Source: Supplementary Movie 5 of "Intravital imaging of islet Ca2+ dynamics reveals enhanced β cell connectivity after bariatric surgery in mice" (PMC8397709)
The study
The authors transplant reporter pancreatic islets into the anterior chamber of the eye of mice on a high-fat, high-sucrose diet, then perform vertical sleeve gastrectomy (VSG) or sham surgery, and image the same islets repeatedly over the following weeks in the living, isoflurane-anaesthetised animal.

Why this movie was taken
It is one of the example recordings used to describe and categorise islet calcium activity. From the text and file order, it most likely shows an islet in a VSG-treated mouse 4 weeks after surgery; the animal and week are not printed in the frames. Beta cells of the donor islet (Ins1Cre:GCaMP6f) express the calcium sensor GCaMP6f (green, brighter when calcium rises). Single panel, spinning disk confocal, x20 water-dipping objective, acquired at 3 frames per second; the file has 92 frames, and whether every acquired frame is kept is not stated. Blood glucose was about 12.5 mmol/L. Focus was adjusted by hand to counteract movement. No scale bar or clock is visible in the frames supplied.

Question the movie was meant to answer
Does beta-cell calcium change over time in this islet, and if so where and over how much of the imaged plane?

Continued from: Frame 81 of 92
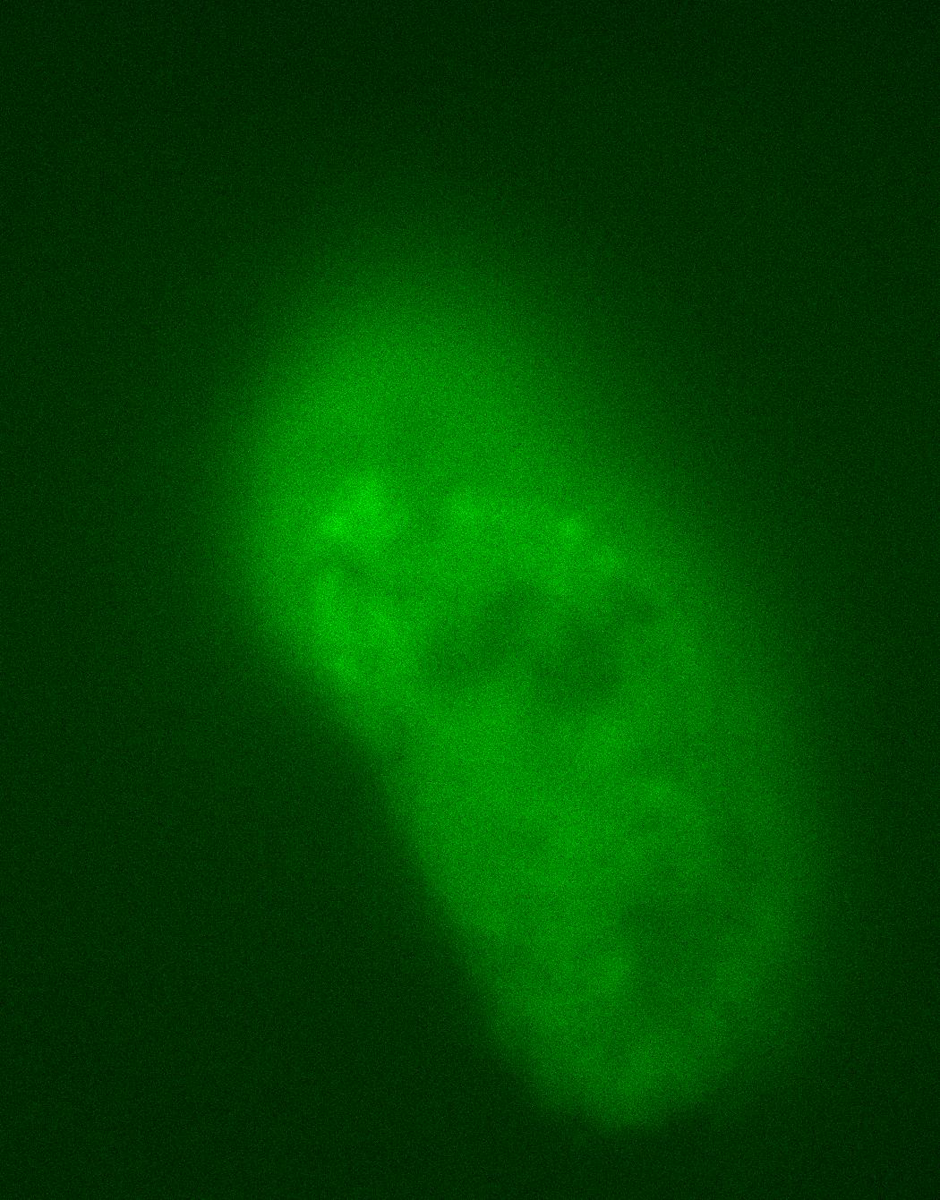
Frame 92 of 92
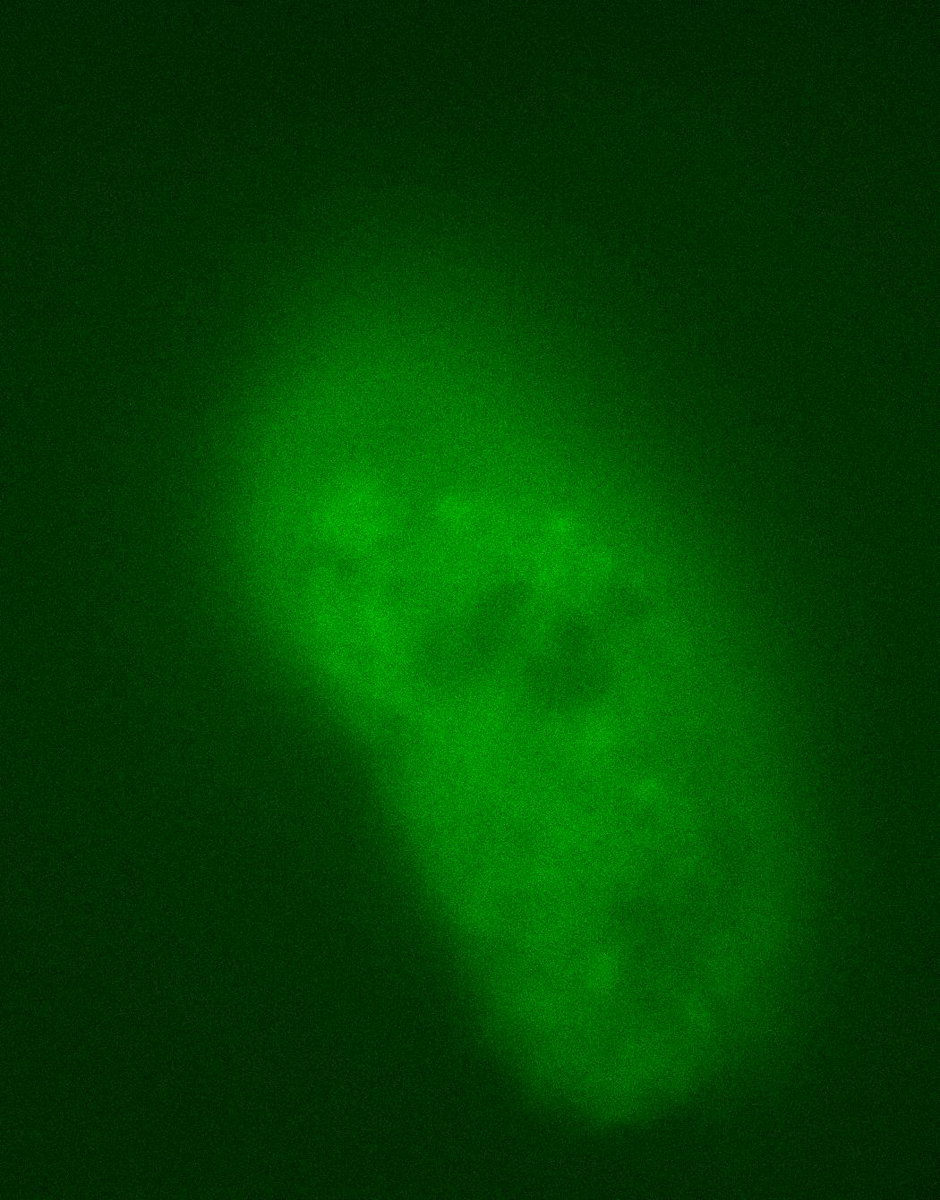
The beta cells are now quiet across the whole imaged plane: no group fires a new pulse for about 3.7 seconds, if no frames were dropped. GCaMP6f blurs and sharpens briefly with movement, but the tapering half, flank and shoulder hold low, nearly steady levels. The blunt end still drifts down, its dome by about a fifth, while the tapering half changes by only a few percent. Bleaching would dim both, so the dome is probably still clearing calcium. Most regions end at roughly half their earlier plateau, although the refocusing a few seconds before makes that figure approximate.

The cells are probably repolarised, with calcium channels mostly closed. Since glucose was measured well above threshold, this is more likely the silent phase between two oscillations than lost glucose drive; another islet recorded in this study stays high for about 16 seconds, falls, and rises again some 19 seconds later. Calcium in this plane therefore changes everywhere: a shared plateau with brief regional bursts, then a switch-off that crossed from the tapering half to the blunt end. That fits an electrically coupled islet, which GCaMP6f alone cannot prove. The dim patches followed the same course at lower signal.

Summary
Glucose metabolism closes K-ATP channels and depolarises beta cells. Calcium then enters through voltage-gated channels and triggers insulin release, while gap junctions pass voltage between neighbours. At about 12.5 mmol/L glucose, this engrafted islet went through most of one calcium episode in roughly 30 seconds (times assume 3 frames per second with none dropped). The tapering half was already high at the start. By 3 s, GCaMP6f had risen by about a fifth to a quarter in the blunt end and flank together, and then in the opposite shoulder. The plane held a shared plateau until about 18 s, with brief pulses of around 10–20% riding on it, some regional and one nearly plane-wide at about 17 s. From about 20 s the tapering half switched off, led by its tip and shoulder-side rim; the shoulder followed, and the blunt end fired two last pulses before falling after 25 s. The plane then stayed quiet, with most regions roughly half as bright as on the plateau. Repolarisation and calcium pumping probably ended the episode, and connexin-36 coupling probably carried the switch-off across the islet, but neither was measured.

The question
Yes: beta-cell calcium changes over time, and it does so over the whole imaged plane, though not all at once. Regions shared a raised plateau and then fell in order along the islet, from the tapering half to the blunt end, over about 6 s. The clearest evidence is in frames 58–69, where the tapering half drops by about a third while the blunt end stays bright and the cell pattern stays in focus, and frames 69–81, where the blunt end pulses and falls while the tapering half stays flat. Neither drift in depth nor bleaching produces that pair. Frames 1–10 show the late part of the rise. Frames 46–58 show that bursts on the plateau can be regional or nearly plane-wide. The single-frame pulses are less certain, because the islet blurs every four or five frames, probably with breathing, and the brightest cells reach the display ceiling. The refocusing near frame 70 makes the total fall approximate. One islet cannot show an effect of surgery.

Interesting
First, the order of switching on and off may match. The tapering half starts at its plateau level and switches off first; the blunt end rises during the recording and stops last. That suggests one wave travelling along the islet, with each region active for a similar time. In isolated islets, waves begin and end at the edge and their axis can rotate between oscillations (PMC11820133). Confidence is high for the order of the fall, low for the start, which was mostly missed. Recording several episodes with fast volumetric imaging would show whether the direction repeats.

Second, fast pulses ride on the slow plateau and vanish where it has ended: late on, the blunt end flickers while the tapering half does not. In slices, fast oscillations are more locally clustered than slow ones (PMC8021717), which may explain why bursts stay regional while the switch-off crosses the plane. Confidence is moderate. A voltage sensor with faster imaging and a calcium-insensitive reference fluorophore would separate bursts from movement.

Third, the dim patches rise and fall in proportion with their surroundings. They may be deep beta cells, or vessels and non-beta cells lit by scattered light. Confidence is low. A vessel dye and a nuclear beta-cell marker would tell them apart.

